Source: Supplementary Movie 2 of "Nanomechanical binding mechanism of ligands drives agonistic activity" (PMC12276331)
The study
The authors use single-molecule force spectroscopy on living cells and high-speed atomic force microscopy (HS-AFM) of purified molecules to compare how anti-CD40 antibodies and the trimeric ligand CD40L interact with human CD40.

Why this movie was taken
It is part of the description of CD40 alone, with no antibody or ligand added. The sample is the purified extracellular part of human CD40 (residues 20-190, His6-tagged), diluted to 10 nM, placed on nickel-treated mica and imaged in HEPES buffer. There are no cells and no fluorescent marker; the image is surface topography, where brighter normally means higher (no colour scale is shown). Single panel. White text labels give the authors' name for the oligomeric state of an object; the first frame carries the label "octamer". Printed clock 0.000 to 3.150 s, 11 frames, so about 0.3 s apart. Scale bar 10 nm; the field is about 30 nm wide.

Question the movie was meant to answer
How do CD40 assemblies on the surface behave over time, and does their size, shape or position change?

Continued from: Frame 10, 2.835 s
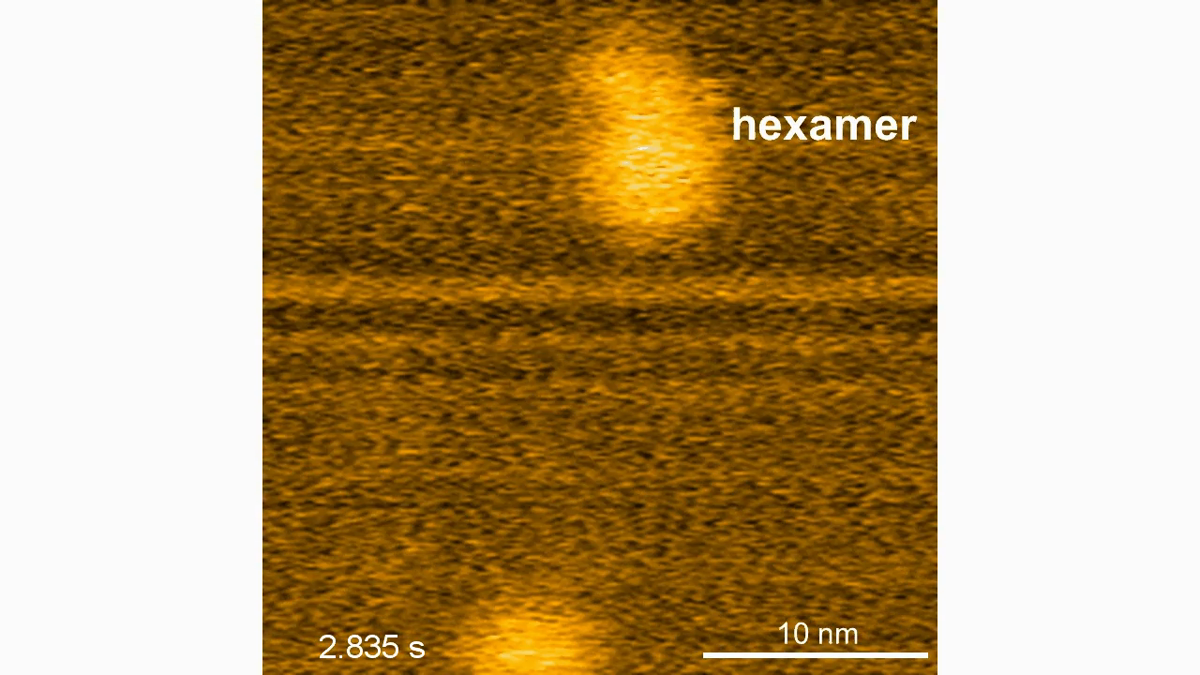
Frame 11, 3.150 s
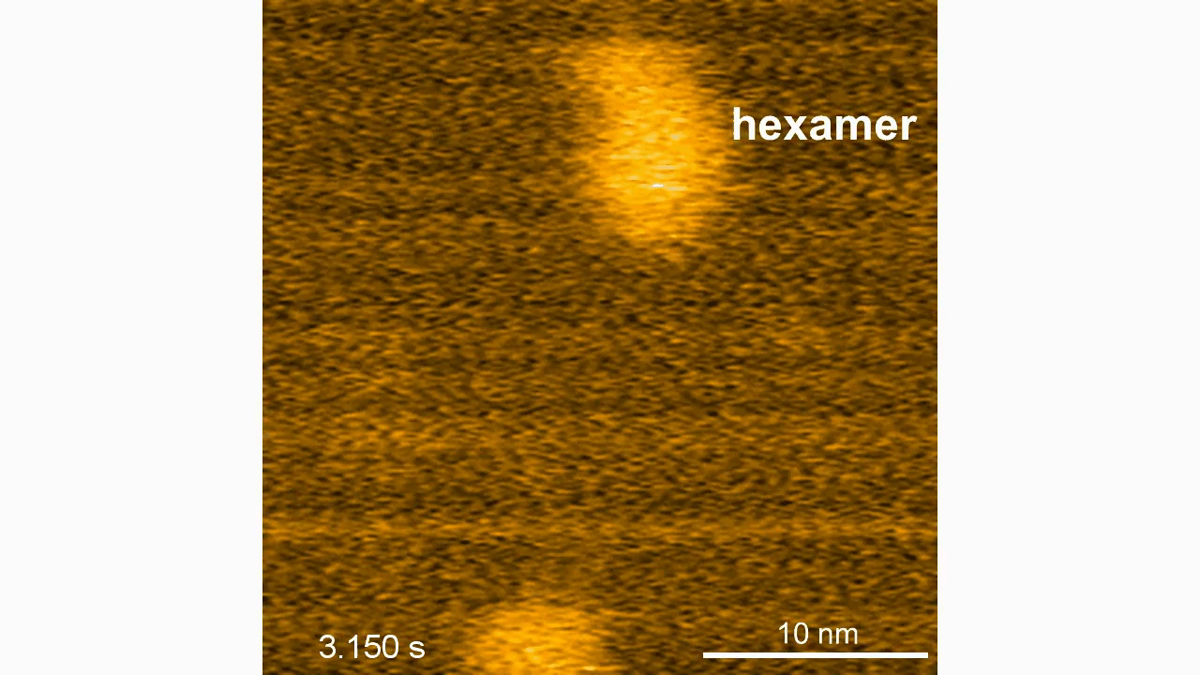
The CD40 hexamer ends the movie intact, about 2.5 s after it was first seen apart from the dimer. It keeps its label, position, footprint and roughly 10 nm length. The end nearer the larger unlabelled particle tapers slightly, but the assembly is no lower above the mica than before, so nothing indicates that its ectodomains have lain flatter; the taper is within the earlier flicker and could be tip-tracking noise. No piece has left it, and the mica around it stays bare. The other particle, cut by the field edge, shifts by only about 0.3 nm and remains separate; it and the hexamer have crept together by about 1 nm since 1.575 s, which is slow drift rather than movement of either.

Over the whole movie, CD40 ectodomains self-associate without ligand into flexible assemblies that can lose a small unit while the larger part persists. The contacts therefore probably differ in strength, although the hexamer's extra surface anchors could also stabilise it. One event under a scanning tip gives neither a dissociation rate nor proof that the split was spontaneous, and assembly on a cell membrane may behave differently.

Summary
CD40 ectodomains, held to nickel-treated mica probably through their His tags, associate without ligand, membrane or cytoplasmic tails. At 0.000 s the assembly the authors call an octamer has a broad body and a narrow arm reaching the field edge. By 0.315 s that arm appears as a rounded lobe joined by a waist 3–4 nm wide, so the assembly is flexible. By 0.630 s the waist is lost and the pieces are labelled hexamer and dimer, the dimer covering about a quarter of the combined footprint. The dimer shifts around the hexamer's end, still almost touching it (0.945 s), becomes splayed and clear of it by about 3 nm (1.260 s), then retreats until the bare gap is about 9 nm (1.890 s), and is out of view by 2.205 s. The hexamer stays about 10 nm long with a steady footprint to 3.150 s, roughly 2.5 s after the split, with only its high points and outline fluctuating. The contacts were therefore probably weaker at the break than within either piece, although subunits are never resolved and tip pushing cannot be excluded.

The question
Partly. The movie clearly shows that a CD40 assembly is not static: it changes shape (0.000–0.315 s), splits (0.630 s), and its smaller product moves and reshapes (0.945–1.890 s). Complete separation is clear only from 1.260 s, because at 0.945 s the narrow gap is partly filled. The hexamer keeps its size and place apart from early stage drift and small later shifts, while fluctuating in shape through 3.150 s. The sizes "octamer", "hexamer" and "dimer" rest on the authors' labels. No lasting rejoining or subunit exchange was seen, but the dimer's fate after leaving the field is unknown. Of two unlabelled neighbours, the small one drifts to the edge from 0.945 s and the larger one enters at 0.630 s, so neither is followed throughout. One event cannot give a rate, show that the split was spontaneous, or predict behaviour on a cell membrane.

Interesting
First, CD40 loses two receptors together, by the labels, and the pair stays one particle while it can be followed. Dimers could be building blocks of larger assemblies: the companion Supplementary Movie 1 shows two labelled monomers joining into a dimer that is still labelled so more than 6 s later, and CD40 dimers form without ligand in other work [PMC5386471]. Confidence is low from one event; count states in many movies and by mass photometry, and mutate candidate contacts in the membrane-distal domain.

Second, the dimer turns from compact to splayed (0.945–1.260 s) as it comes clear of the hexamer. Opening may expose surfaces normally buried in the assembly, or just reflect motion during scanning; its apparent loss of height at that moment is shared by the hexamer and carries no weight. Confidence is low; image isolated dimers faster and compare an interface-crosslinked version.

Third, the dimer travels while the hexamer stays. More His-tag anchors could hold the hexamer, or the tip may push the smaller particle along the fast scan axis; an HS-AFM tip can break even streptavidin–biotin bonds [PMC7496922]. The difference in mobility is clear, its cause is not; vary tip force and scan direction, and repeat with CD40 tethered to a supported lipid bilayer.

